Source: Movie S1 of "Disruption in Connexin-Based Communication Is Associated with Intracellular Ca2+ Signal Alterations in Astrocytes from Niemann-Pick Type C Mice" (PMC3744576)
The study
The authors culture astrocytes from the cortex of 2-day-old mice with or without the Npc1 gene product, whose loss causes cholesterol to build up in late endosomes/lysosomes. They test whether lack of NPC1 affects cell-to-cell channels, membrane hemichannels and calcium signalling.

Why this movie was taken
It compares the intracellular calcium signal in the two genotypes under control conditions, with no stimulus applied. Left panel: wild-type (Npc1+/+) astrocytes; right panel: Npc1-deficient (Npc1-/-) astrocytes. Cells on glass coverslips were loaded with Fura-2 AM and imaged with a 40x water-immersion objective. The colours are a pseudo-colour display of the 340/380 nm ratio, which rises when calcium rises; no colour key is shown in the frames. Frames are 3 s apart, for 4 min 30 s; the clock at the top reads min:s. No scale bar is shown.

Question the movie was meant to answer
Does the calcium signal change over time in unstimulated astrocytes, in which cells, and does this differ between the two genotypes?

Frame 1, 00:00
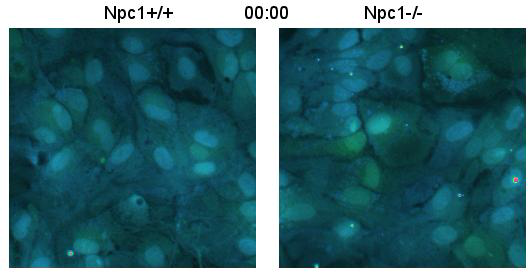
Two confluent sheets of cortical astrocytes are at rest, flat and closely apposed, with oval nuclei that stand out mainly because the cell is thicker there and holds more Fura-2. In astrocytes generally, pumps and exchangers keep cytosolic calcium near 100 nM by moving it into the ER or out of the cell. IP3 receptors can release the ER store in brief transients, and calcium can also enter across the plasma membrane. Connexin gap junctions can pass IP3 between neighbours, while open hemichannels can release ATP, which drives calcium signals through purinergic receptors, and may admit calcium. NPC1 normally helps cholesterol leave late endosomes and lysosomes; the experiment asks whether its loss disturbs calcium when nothing stimulates the cells.

Most cells of both genotypes now share a similar, apparently low ratio, with no group of neighbours strongly raised together. Several Npc1-/- cells, notably one with a long process beside a cell border, one just below it and one near the bottom margin, seem to sit modestly higher, but a few wild-type cells also differ slightly. One Npc1-/- cell, apparently with two touching nuclei, has granules clustered beside them, possibly dye trapped in organelles; this does not demonstrate cholesterol storage. The isolated intense specks are too small to be read as whole-cell calcium rises. One time point cannot separate a stable baseline difference from a transient caught midway.

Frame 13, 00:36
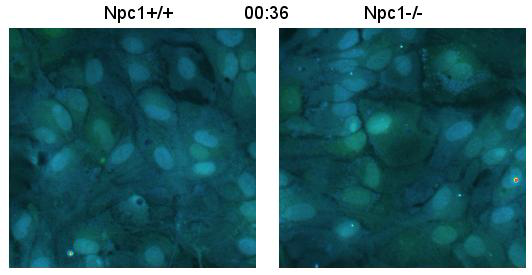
Individual Npc1-/- astrocytes produce brief calcium transients without any stimulus, mostly out of step. A cell at the left margin is already high at 00:03 and recovers by about 00:27. A thin cell on the opposite side peaks near 00:09, and one at that far margin at 00:18, back near baseline by 00:30. In the granule-bearing cell the rise shows first in thin cytoplasm at its outer edge (00:12–00:15) and reaches the paired nuclei at 00:18–00:21, so calcium probably spreads across the cell. Two cells near the bottom margin peak around 00:30 and one near the upper left margin at 00:36. No front crosses the sheet.

A fast rise and recovery within seconds fits a pulse of ER release or calcium entry, then clearance by pumps; the ratio cannot tell these sources apart. The process-bearing cell peaks near 00:21 and has mostly fallen by 00:36, so its raised level was a transient rather than a fixed baseline. Several Npc1-/- cells change abruptly between the first two frames, so that gap may exceed 3 s.

Wild-type astrocytes are quieter but not silent: one cell rises slowly from about 00:06 to a plateau at 00:21–00:30, and one at the upper margin fires sharply near 00:33. One field per genotype makes the difference only suggestive.

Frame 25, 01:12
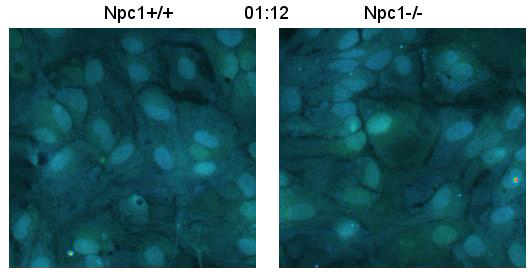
The granule-bearing Npc1-/- astrocyte fires the strongest calcium transient so far, and it travels through the cell. At 00:48 the outer-edge cytoplasm is already high while the paired nuclei are only starting; the nuclei peak at 00:51, when the thin cytoplasm on the opposite side also rises, and the cell is close to baseline by 00:57–01:00. The same order, outer edge then nuclei, held in its weaker rise near 00:18–00:21, so it probably signals repeatedly from one favoured site. Calcium-sensitised IP3 receptors passing release from one patch of ER to the next would move it this way; a burst of entry at that edge remains possible. The rise stops at the borders with the cells beside and below it, so nothing visibly spreads to them. The granules themselves change little, which would suit dye trapped outside the cytosol.

The Npc1-/- cell near the upper left margin, high at 00:36, recovers by about 00:51, whereas the left-margin cell is already at rest. In the wild-type sheet, the upper-margin cell clears its transient by about 00:51 and the slowly rising cell drifts down to its neighbours' level by about 01:00–01:10, a slower fluctuation.

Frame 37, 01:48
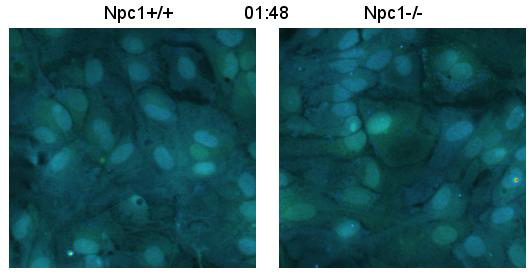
Several Npc1-/- astrocytes fire again, and this time their transients bunch together. The left-margin cell climbs gradually from about 01:12 and peaks near 01:30. A cell near the bottom margin peaks at 01:24, and the far-margin cell and the thin cell near it peak at about 01:30. In the granule-bearing cell the outer edge rises at 01:27 and the nuclei peak at 01:33, the same direction of spread as before; it is back near baseline by about 01:45.

That cell last peaked at 00:51, so it fires again after about 42 s, and more weakly. Such repetition would suit IP3 receptors recovering while the ER refills, and incomplete refilling could lower the second peak, though two large peaks do not establish a rhythm.

The bunching softens my earlier "out of step" reading. Diffusing ATP could link separated cells, but the left-margin cell, on the opposite side of the field, starts first and no front advances, so coincidence is equally possible. By 01:48 the upper-left-margin cell is rising again. Wild-type astrocytes also signal: the upper-margin cell fires a second, weaker time near 01:36, about a minute after its first, and a bottom-margin cell rises around 01:21–01:27.

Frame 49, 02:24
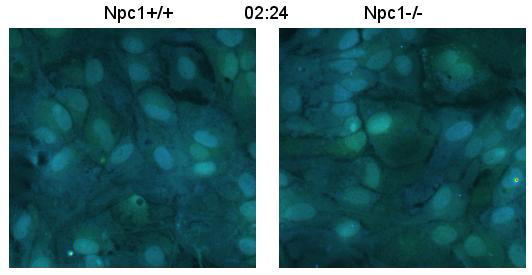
The granule-bearing Npc1-/- astrocyte fires a third time, making a repeating calcium oscillation more convincing. Its outer edge rises by 02:03, its nuclei peak at 02:09–02:12 and it is mostly down by 02:24. Its large peaks now fall near 00:51, 01:33 and 02:10, about 40 s apart, and each is weaker than the last. Probably each release empties part of the ER, refilling and IP3-receptor recovery set the wait, and refilling falls short; periodic entry that fades could produce the same ratio.

A small cell above the packed column peaks near 02:15, but the cell between it and the granule-bearing cell barely changes, so contact-by-contact spread is not evident. The upper-left-margin cell peaked around 01:51 and has recovered. By 02:24 other Npc1-/- cells are up: the thin cell near the far margin strongly enough to notice, the process-bearing cell slightly, and the bottom-margin cell, which peaked at 02:21.

Wild-type astrocytes signal repeatedly too. The slowly fluctuating cell rises again, peaking at 02:06–02:09 about 100 s after its first rise; the upper-margin cell is up a third time by 02:24, and the vacuole-bearing cell is still climbing. The genotypes therefore seem to differ in frequency and strength rather than in whether they signal.

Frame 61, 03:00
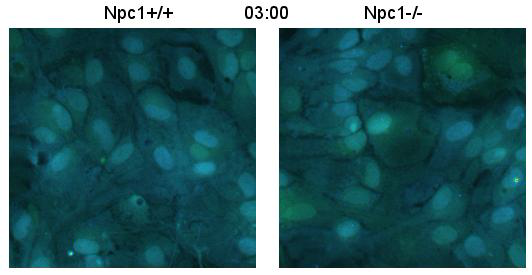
The granule-bearing Npc1-/- astrocyte releases calcium a fourth time on roughly its earlier schedule, but weakly and slowly. It is low at 02:30, begins rising by 02:36 and holds a low plateau from about 02:45 that is still present at 03:00. The interval stays near 40 s while the height keeps falling, which suits a damped oscillator; the longer pulse may mean that release or entry lasts longer or that clearance lags.

Other Npc1-/- cells repeat on slower schedules. The far-margin cell peaks at 02:36 and is nearly recovered by 02:42, after rises at 00:18 and 01:30. The thin cell near it peaked at 02:27; its earlier peaks, near 00:09 and 01:30, also came with or up to 9 s before the far-margin cell's, so these two may be weakly coupled, although three events cannot show it. The left-margin cell is up from about 02:39 and stays raised at 03:00, roughly 85 s after its last peak, and the upper-left-margin cell is modestly raised. Such different intervals suggest that most cells set their own timing.

In wild type, the vacuole-bearing cell completes one slow transient: it peaks at 02:33 and is nearly back to baseline by 03:00. The upper-margin cell subsides after about 02:27.

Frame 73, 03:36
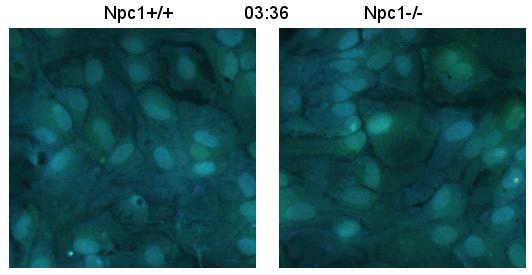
The granule-bearing Npc1-/- astrocyte fires its fifth pulse since 00:51. It recovers from its slow fourth pulse by about 03:15, begins climbing at 03:21–03:24, peaks near 03:30 and is easing at 03:36. Keeping its roughly 40 s interval after that prolonged pulse fits a self-sustaining oscillator in which release, reuptake and receptor recovery repeat, though rhythmic entry remains possible. The troughs between pulses now sit higher than at first while the peaks stay low, so the swing has narrowed.

The far-margin cell, low through 03:24, rises by 03:30 and peaks at 03:33, about a minute after its last transient. The thin cell beside it again led, peaking weakly near 03:25: four matched pairs favour some link between them. But timing alone is weak evidence. The bottom-margin Npc1-/- cell (00:30, 01:24, 02:21, 03:15) and the upper-margin wild-type cell (00:33, 01:36, 02:27, 03:15) keep similar step, although they lie in separate cultures and cannot be coupled.

The left-margin cell recovers by about 03:15, and the small upper cell is raised around 03:21–03:33. In wild type, the slowly fluctuating cell begins a third, fainter rise, about 95 s after its second, while the vacuole-bearing cell is back at baseline.

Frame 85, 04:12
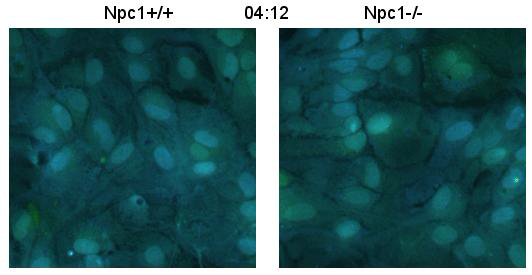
A wild-type astrocyte near the left margin now produces the sheet's largest calcium rise. It starts at 04:00 in a narrow strip of cytoplasm beside the nucleus and strengthens through 04:12, while the nucleus follows several seconds later and rises less. Release probably starts at a local cluster of IP3 receptors or from local entry and then spreads inward, although a thinner, differently loaded region could exaggerate the contrast. A second wild-type cell at the upper margin, silent until now, is also raised from about 04:00. Large wild-type events are rarer here than in the Npc1-/- sheet, not absent.

Npc1-/- astrocytes keep firing separately. The far-margin and small upper cells recover by 03:42. The upper-left-margin cell is raised from about 03:51, peaks near 04:03 and is easing by 04:12. The left-margin cell gives only a low, broad rise, its weakest yet. A small cell just above it at the very margin, quiet all along, starts a steep rise after 04:06, and the small upper cell's neighbour begins rising too. The granule-bearing cell stays slightly above its early baseline, with at most a faint bump near 04:12, so its oscillation seems to be damping; a further full pulse is not clear.

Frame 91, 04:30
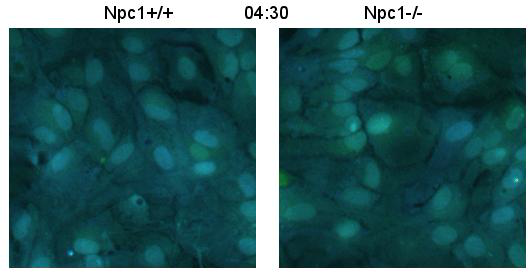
Calcium now rises in one Npc1-/- cell after another, the closest thing to spread between neighbours in this recording. The cell beside the small upper cell is rising at 04:12 and high by 04:18; the small upper cell follows from 04:15, peaks at 04:24–04:27 and begins easing by 04:30. The closely packed cells next to them stay low until 04:24, then several lift slightly together at 04:27–04:30. IP3 through gap junctions or released ATP could carry such a signal, but the last step is faint and the recording ends before it can be followed.

Elsewhere in that sheet, the small cell above the left-margin cell peaks near 04:24 and is still high, while the left-margin cell itself is only slightly raised. The far-margin cell rises again by 04:27–04:30, nearly a minute after its last event, once more after the thin cell. The granule-bearing cell gives no clear further pulse, so its oscillator has probably damped.

The wild-type cell near the left margin clears its rise: the strip beside its nucleus fades by 04:24 and is near baseline by 04:27, as the second upper-margin cell also recovers. This reversal makes a real calcium change more likely than fixed uneven loading.

Across the recording, spontaneous transients occur in both genotypes but appear more frequent, larger and more repetitive without NPC1. One field each cannot establish the difference or its cause.

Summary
Confluent astrocytes hold cytosolic calcium low by pumping it into the ER or out of the cell; brief ER release or entry raises it until pumps restore baseline. In this movie, individual cells fired without stimulation and most of their neighbours stayed low. The granule-bearing Npc1-/- cell rose weakly near 00:20, then gave five pulses, at 00:51, 01:33, 02:10, 02:45–03:00 and 03:30, about 40 s apart and mostly shrinking, with no clear further pulse. In the early, clearest pulses its outer-edge cytoplasm rose about 3 s before its paired nuclei. The Npc1-/- far-margin cell fired at 00:18, 01:30, 02:36, 03:33 and 04:27–04:30, roughly once a minute, with or up to about 10 s after the thin cell near it. The bottom-margin cell fired about every 55 s and the left-margin cell about every 80–85 s. No front crossed the sheet, although from 04:12 small upper Npc1-/- cells rose one after another. Wild-type cells also repeated: an upper-margin cell fired at 00:33, 01:36 and 02:27, and a slower cell near 00:27, 02:06 and 03:39. Single wild-type events came in the vacuole-bearing cell (02:33) and the left-margin strip (04:00–04:24). Cycles of IP3-receptor release and ER refilling probably explain the repeats, but the ratio cannot exclude rhythmic entry.

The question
The movie answers partly. Calcium clearly changes over time in unstimulated astrocytes of both genotypes, in scattered cells. Clear transients appear in roughly twelve Npc1-/- cells against about six wild-type cells among similar numbers in view, and the Npc1-/- events are larger and more often repeated. At 00:51 and 01:33 the granule-bearing Npc1-/- cell is far above any wild-type cell; wild-type signalling shows at 00:33, 02:33 and 04:12. A lasting baseline difference is not evident, since several cells raised at 00:00 later fell and both sheets drift slightly upward. One field each, without a ratio key, cannot establish a genotype effect or its channel mechanism. Other work reports more spontaneous IP3-receptor release from the ER in NPC1-deficient cells (PMC10382591, neurons), which would fit but is not tested here.

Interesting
1. The granule-bearing Npc1-/- cell pulses regularly, mostly from the same edge, then weakens while its resting level creeps up. It could be an ER oscillator running down. I am fairly confident of the rhythm and damping, not of the source. Longer recordings with ER-pump block, IP3-receptor inhibition or calcium-free medium would test it.

2. Coupling looks weak but perhaps not absent. The granule-bearing cell's contacts do not follow it, yet the thin and far-margin cells keep close order through five events and the small upper cells rise in sequence at the end. Confidence is low: a wild-type and an Npc1-/- cell in separate cultures keep equally close step by chance. Gap-junction block, apyrase, and uncaging IP3 in one cell would separate chance, contact and ATP.

3. The same cell's perinuclear granules lose about a quarter of their brightness and nearly half their contrast by 04:30, faster than a nearby nucleus dims. Organelles might be losing trapped dye, or it might bleach faster there; focus drift is less likely because that nucleus stays sharp. Lysosomal markers, filipin staining and less ultraviolet exposure would help; less exposure would also test whether illumination provokes the signals.

